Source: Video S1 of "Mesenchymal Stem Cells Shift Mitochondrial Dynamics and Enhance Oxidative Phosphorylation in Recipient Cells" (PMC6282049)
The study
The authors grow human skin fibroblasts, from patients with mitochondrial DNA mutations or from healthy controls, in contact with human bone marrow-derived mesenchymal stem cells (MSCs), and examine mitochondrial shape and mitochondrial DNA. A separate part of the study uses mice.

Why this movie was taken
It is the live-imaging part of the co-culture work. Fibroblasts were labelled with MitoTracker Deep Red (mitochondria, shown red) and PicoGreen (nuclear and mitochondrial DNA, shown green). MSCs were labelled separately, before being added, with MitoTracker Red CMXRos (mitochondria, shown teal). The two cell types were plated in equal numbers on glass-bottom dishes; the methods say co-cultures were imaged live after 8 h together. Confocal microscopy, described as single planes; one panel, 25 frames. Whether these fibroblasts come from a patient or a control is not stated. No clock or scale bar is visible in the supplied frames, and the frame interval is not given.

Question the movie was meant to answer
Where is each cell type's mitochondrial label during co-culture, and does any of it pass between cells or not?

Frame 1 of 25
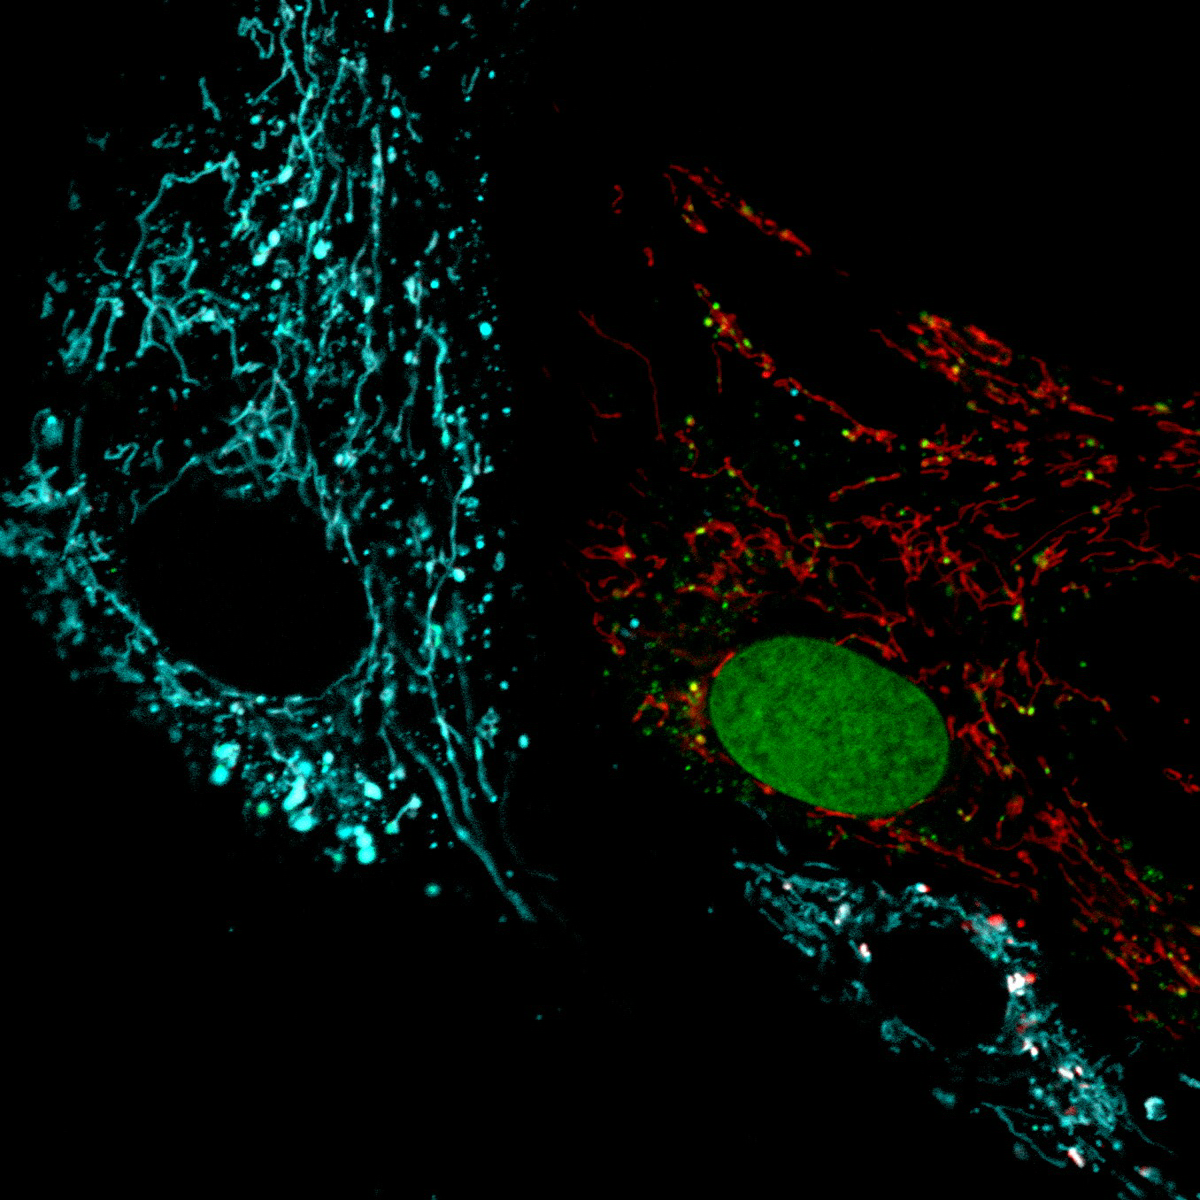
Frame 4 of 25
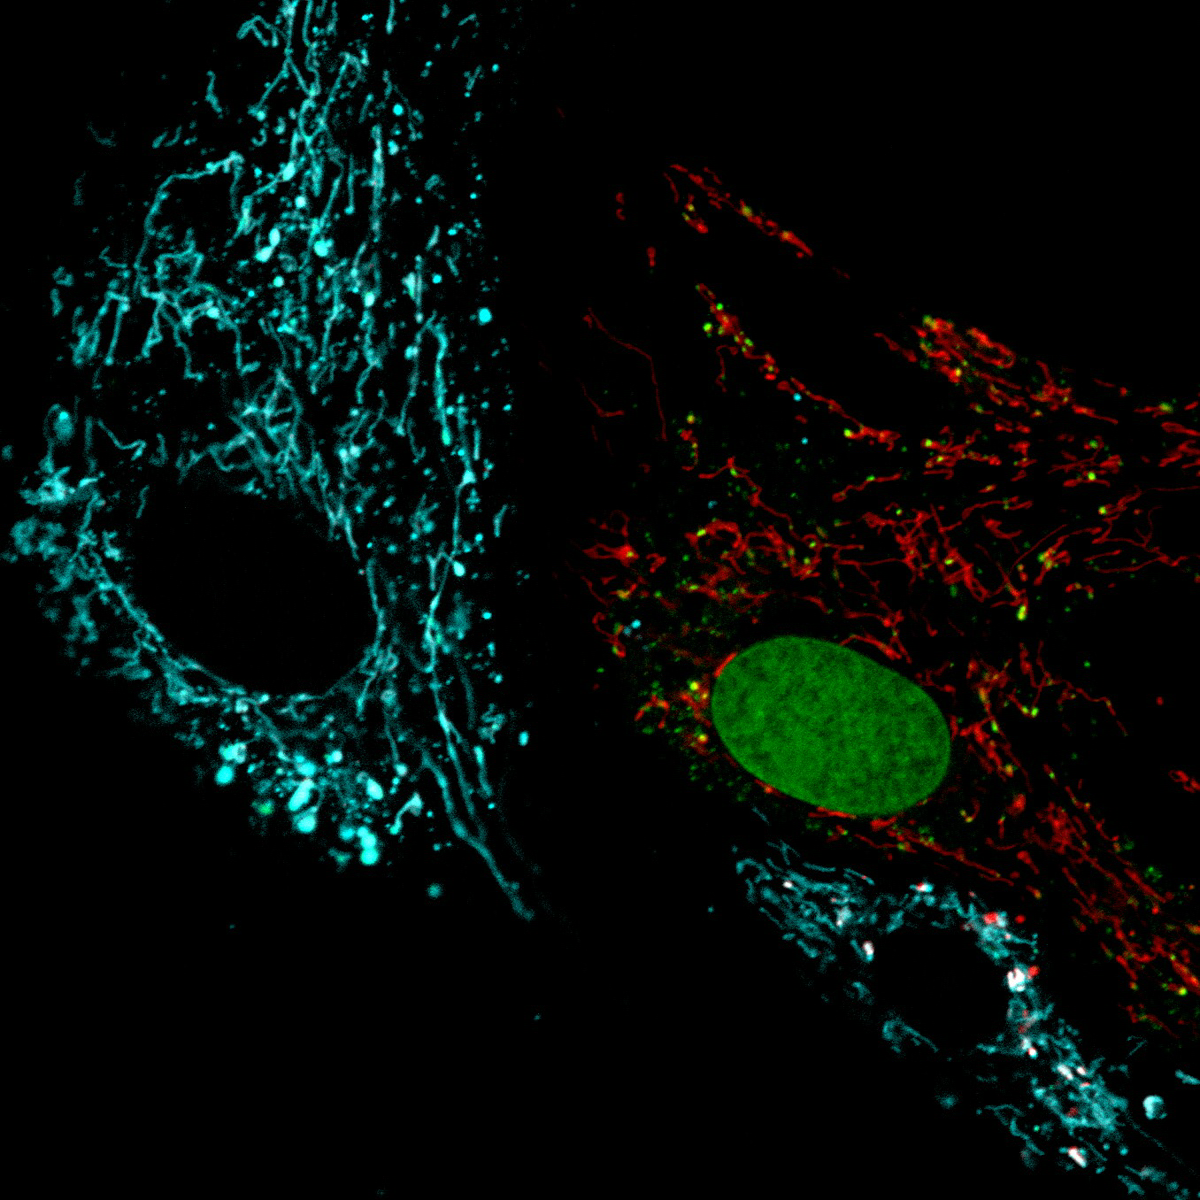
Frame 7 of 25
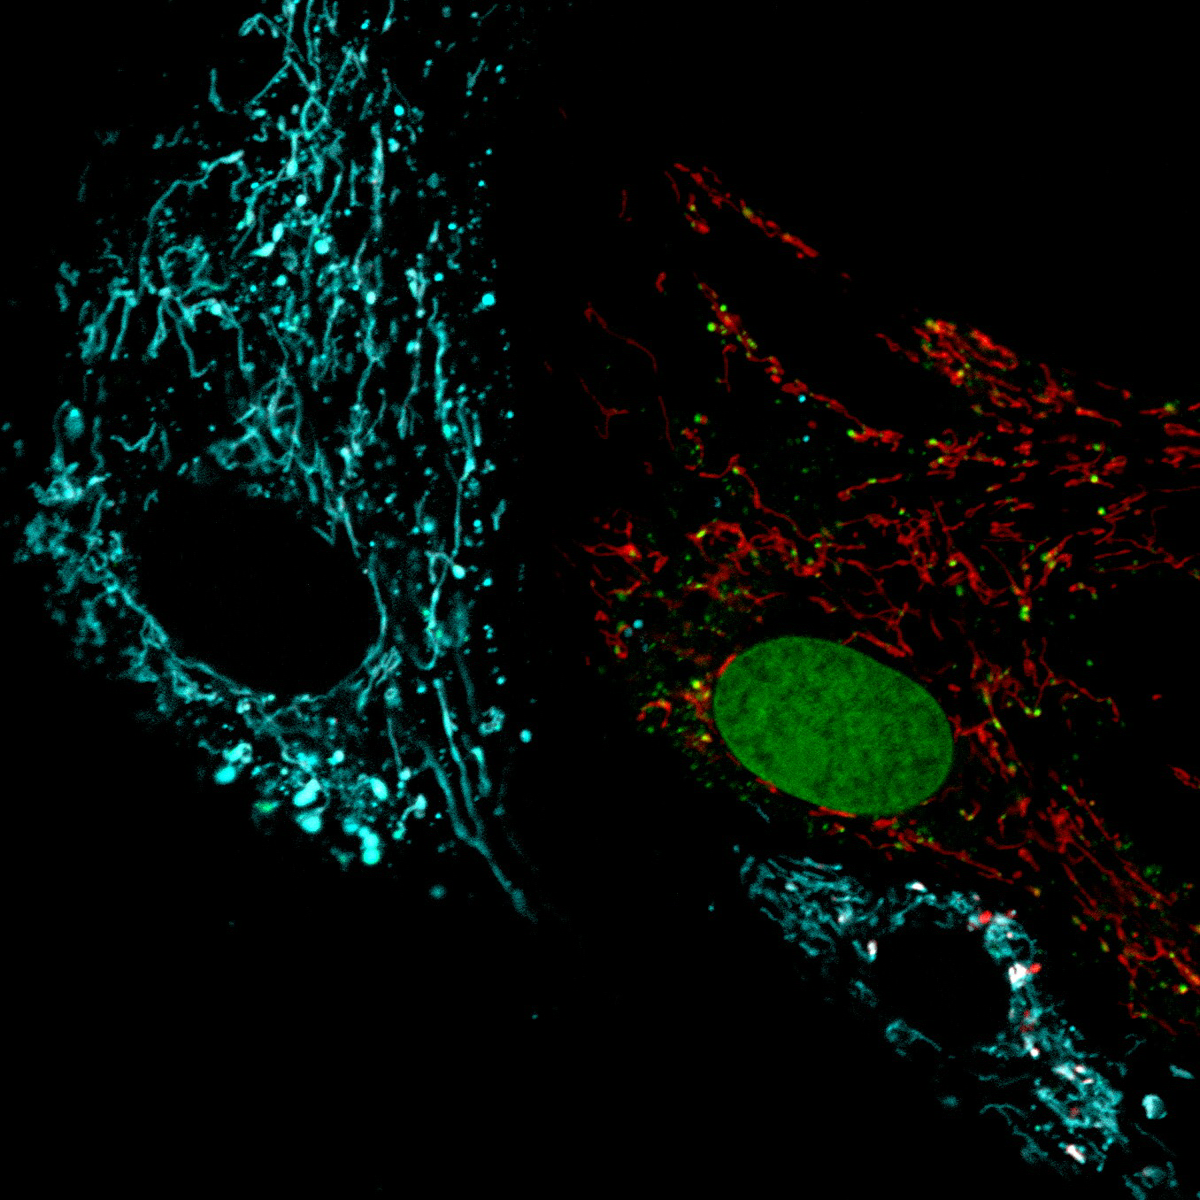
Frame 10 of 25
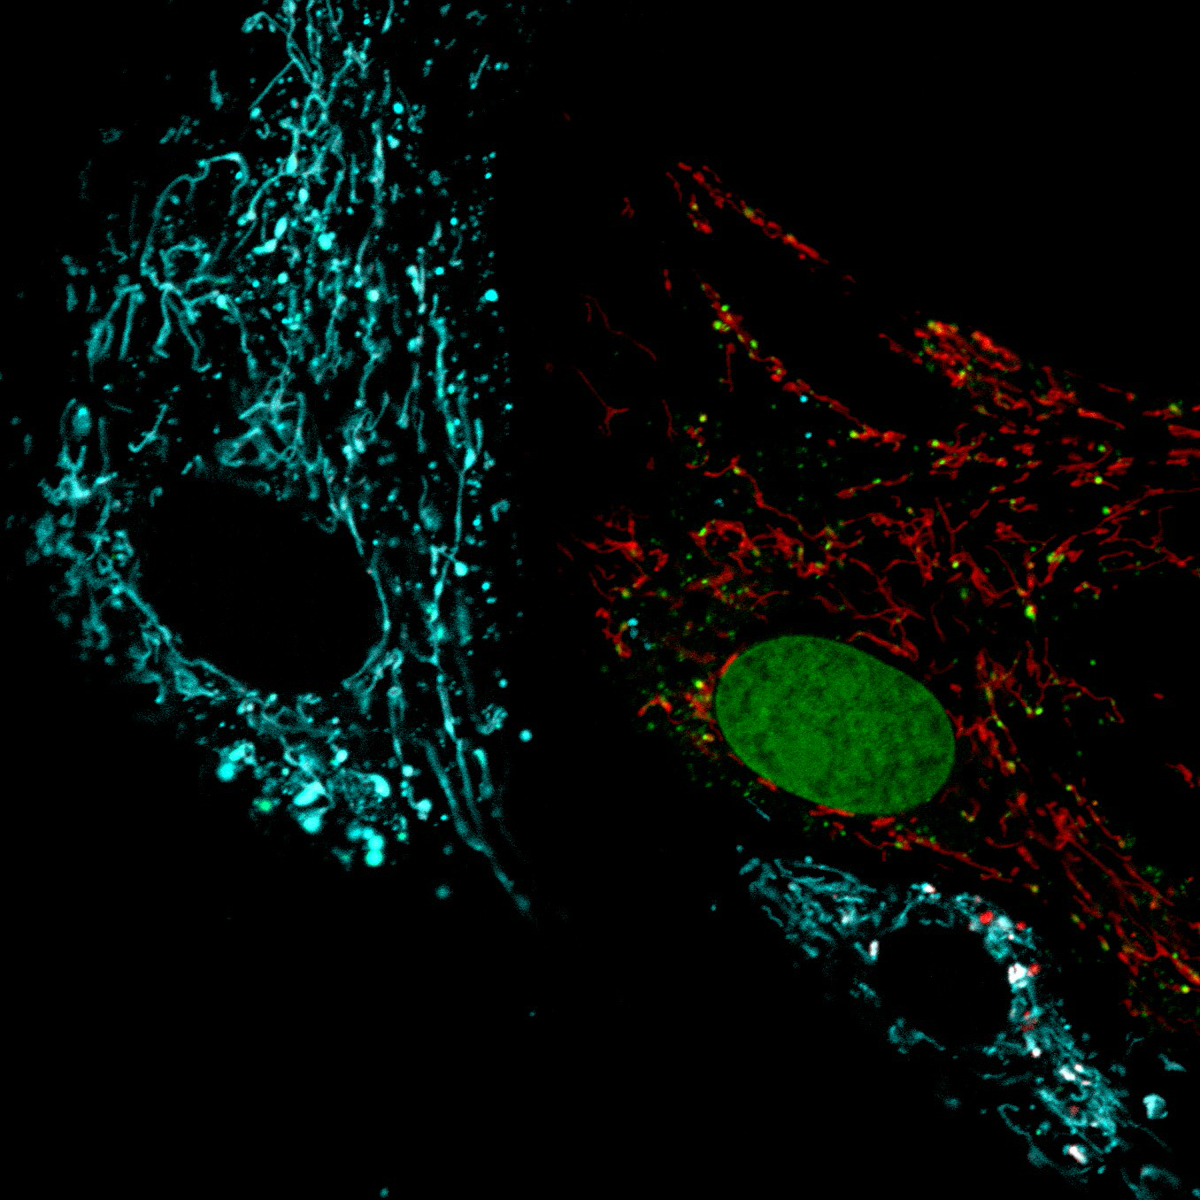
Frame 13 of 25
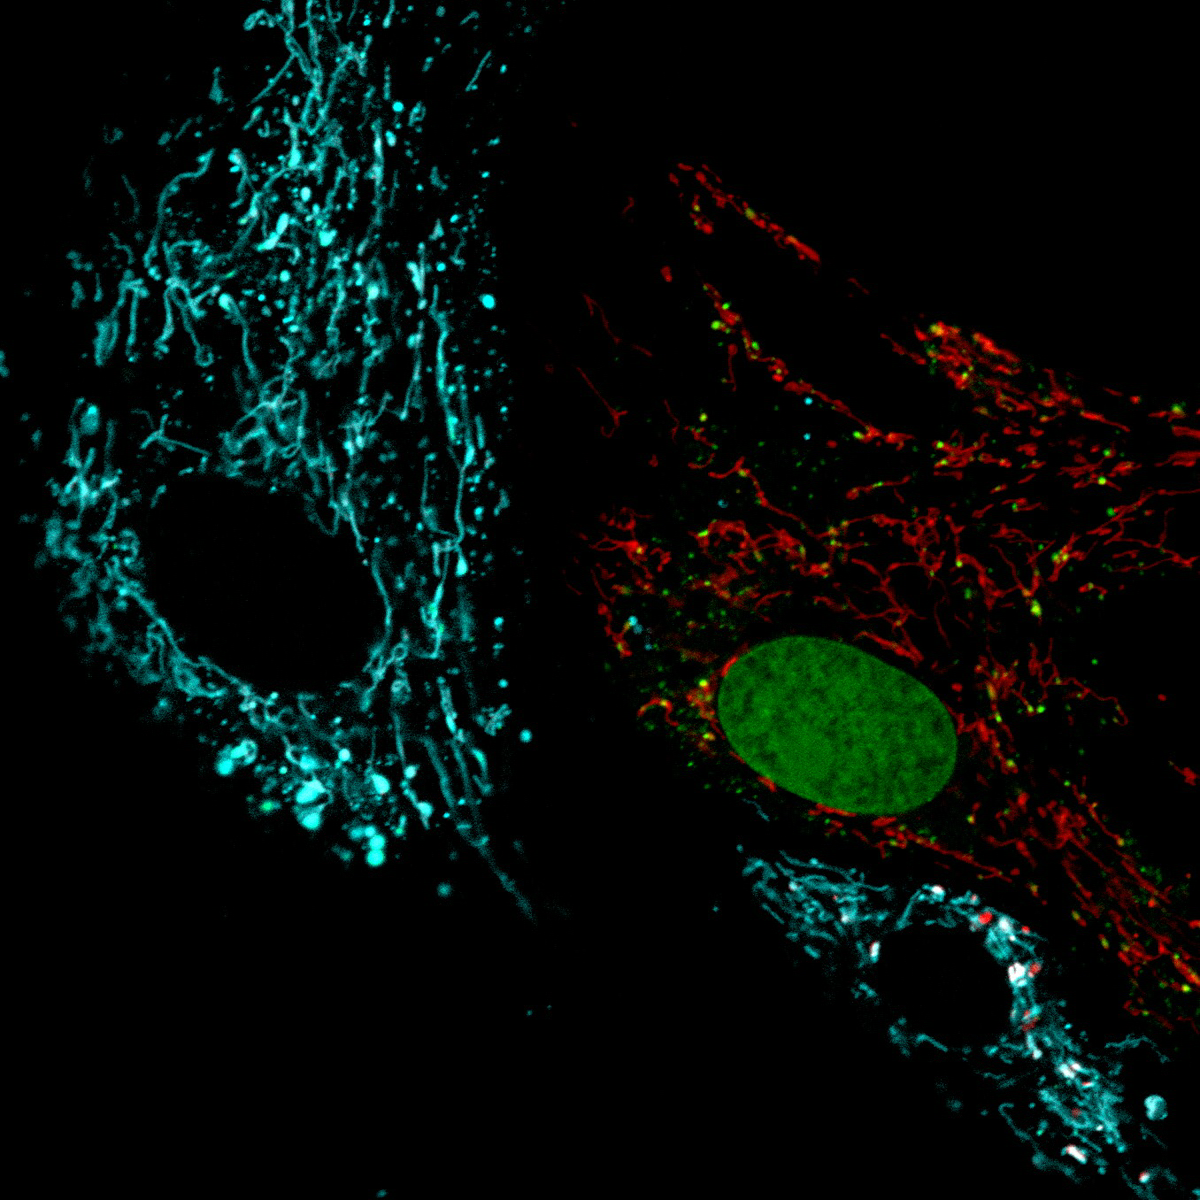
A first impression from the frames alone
A CMXRos filament stays behind at the fibroblast's edge after its thread to the MSC disappears. Seen: a thin CMXRos thread joins a smaller-MSC tubule to a short filament in frames 1-3 and is gone at frame 4. The MSC tubule then folds back, while the filament stays and bends but does not travel. Inference: this could be a stretched mitochondrion broken inside a thin protrusion, leaving a piece in or on the fibroblast, or a fragment left on the dish by a withdrawing protrusion. It is the only candidate separation event between cells in the movie, and the final compartment of the filament is unresolved.

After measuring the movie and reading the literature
A mitochondrion piece detaches beside a neighbouring cell
In one event in one movie, a very faint thread linking a short stem-cell-labelled mitochondrial piece to the stem cell's network fades within four frames and the piece stays beside the fibroblast's edge; which cell it ends up in cannot be told, and ordinary splitting inside the stem cell's own thin margin is the simplest account.

What would settle this cannot be tested here: no membrane label, one optical plane, no time scale, one movie. The claim is limited to one event.

The first reader's observation holds. A short teal (MSC-labelled) filament lies just below the fibroblast nucleus, and a very faint thread runs from it to a tubule at the tip of the smaller MSC. The thread is 4-10 grey levels bright. It beats random dark spans in two of the three claimed frames (frame 1, p = 0.007; frame 3, p = 0.027), is marginal in frame 2 (p = 0.056), and fades through frame 4 (p = 0.16) rather than snapping sharply. Compression blackens much of the gap later, so later absence is not proof of a break. The filament is drawn about 8 pixels (roughly 1 um) towards the MSC in frames 2-4, then stops and lengthens, while the MSC end forks and folds back. Released tension is my inference.

Which cell owns the filament is open. In frame 1 it touches the fibroblast's PicoGreen haze; by frames 21-25 that haze has receded, leaving the filament at or outside the visible margin. Its small steps correlate weakly with MSC structures and not with the fibroblast nucleus, although one MSC-side dot gives the opposite sign. Against a simple reading, nearby fibroblast mitochondria hardly move in x, and of four trackable teal puncta over the fibroblast two move 19 pixels and two only 2-8. Colour does not separate the two cells.

The simplest account is division, or thinning, of a stretched MSC mitochondrion in the MSC's own thin margin, about even odds. Tail-autotomy fission, in which a thin tubule extends and disconnects under tension, is an established process with this appearance. The main rival is a thread that left the focal plane, since the filament and nearby dots change brightness. Shedding on a retraction fibre or delivery into the fibroblast remain possible. Whether this is the only such event was not established: my automatic search failed to recover it.

The paper presents the video as bidirectional transfer without pointing to an event or measurement. Fig 1B shows the same field as a control co-culture, with Deep Red signal in the MSCs too; Figs 2 and 3 plot morphology and mtDNA clustering, not transfer. MitoTracker signal can pass between cells without mitochondria. This is a plausible single case of known fission beside a neighbour, not evidence of transfer.

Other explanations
A. The thread left the focal plane and the pieces remain joined: about 25%. FOR: single plane; the filament and two nearby dots brighten over the movie (dot 735: 50 to 143). AGAINST: the fork and fold-back of the MSC end and the stop of the pull coincide with the fading; whole-field sharpness shows no jump at frame 4.

B. A fragment in a retraction fibre, or left on the dish by a withdrawing MSC protrusion: about 10%. FOR: small net movement while the MSC tip (+7.7 px) and nucleus (+14.9 px) shift. AGAINST: it keeps bending; no fixed point on the dish could be found to test it.

C. A fragment in or attached to the fibroblast, i.e. genuine transfer: about 12%. FOR: it begins on the PicoGreen margin, and local fibroblast mitochondria and 2 of 4 teal puncta move as little as it does. AGAINST: the margin recedes from it, and it does not travel inwards.

D. Noise, compression or chance alignment with no real thread: about 3%, given p = 0.007 and 0.027 in frames 1 and 3.

E. Leaked CMXRos staining a fibroblast mitochondrion: under 2%; no Deep Red above what thin MSC objects show.

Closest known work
Nearest, opened: PMC10998583, tail-autotomy fission. A thin tubule extends from a mitochondrion and disconnects at its base or within the tubule, or retracts; driven by tensile force, about 6-14% of natural fission events. Same: thin connection, disconnection, fold-back of one end. Differs: within single cells with genetic labels. What is left as new here: only the place, beside a second cell, in one event.

PMC7478960 (abstract only): KIF5B-driven mitochondrial tubulation; no cell boundary.

PMC9786993 (opened): migrasomes and mitocytosis, mitochondria shed on retraction fibres; round migrasomes on fibres are not seen here.

PMC10917768 (opened): MitoTracker Red signal passes between cells more often than genetically labelled mitochondria. PMC13030966 (abstract only): MitoTracker transfers without mitochondria. Both limit a transfer reading.

PMC6556302 (opened): umbilical MSC mitochondria reported to reach MELAS patient fibroblasts, blocked by cytochalasin B; no breaking thread in the passages read.

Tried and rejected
Automatic search for other detachments: failed its positive control, because it did not flag this filament in frames 1-4 and instead flagged it in frames 10-11, when its two halves separate; its 23-36 hits, mostly in the large MSC, are not used. Gap of each object to the main network: unusable, since the object chosen as 'main' changed between frames (filament gap 33 to 191 px). Colour test for Deep Red in the filament: apparent excess over the bulk network also occurs in thin isolated MSC objects, so it is an effect of thinness and compression. Thresholded fibroblast edge: triggered by the filament's own green; replaced by a profile normal to it. Motion matching to name the owner cell: inconclusive. My first draft said the teal puncta over the fibroblast move about +24 px; that was one punctum, frames 1-25, and the count of all puncta does not support it as a rule. Stage drift from debris: no fixed reference found, and that call ended in an error. Global focus: sharpness falls slowly, no jump at frame 4. Repeated frames: none. By eye, beads and thin arms fade and separate in the lower tail of the large MSC; not counted.

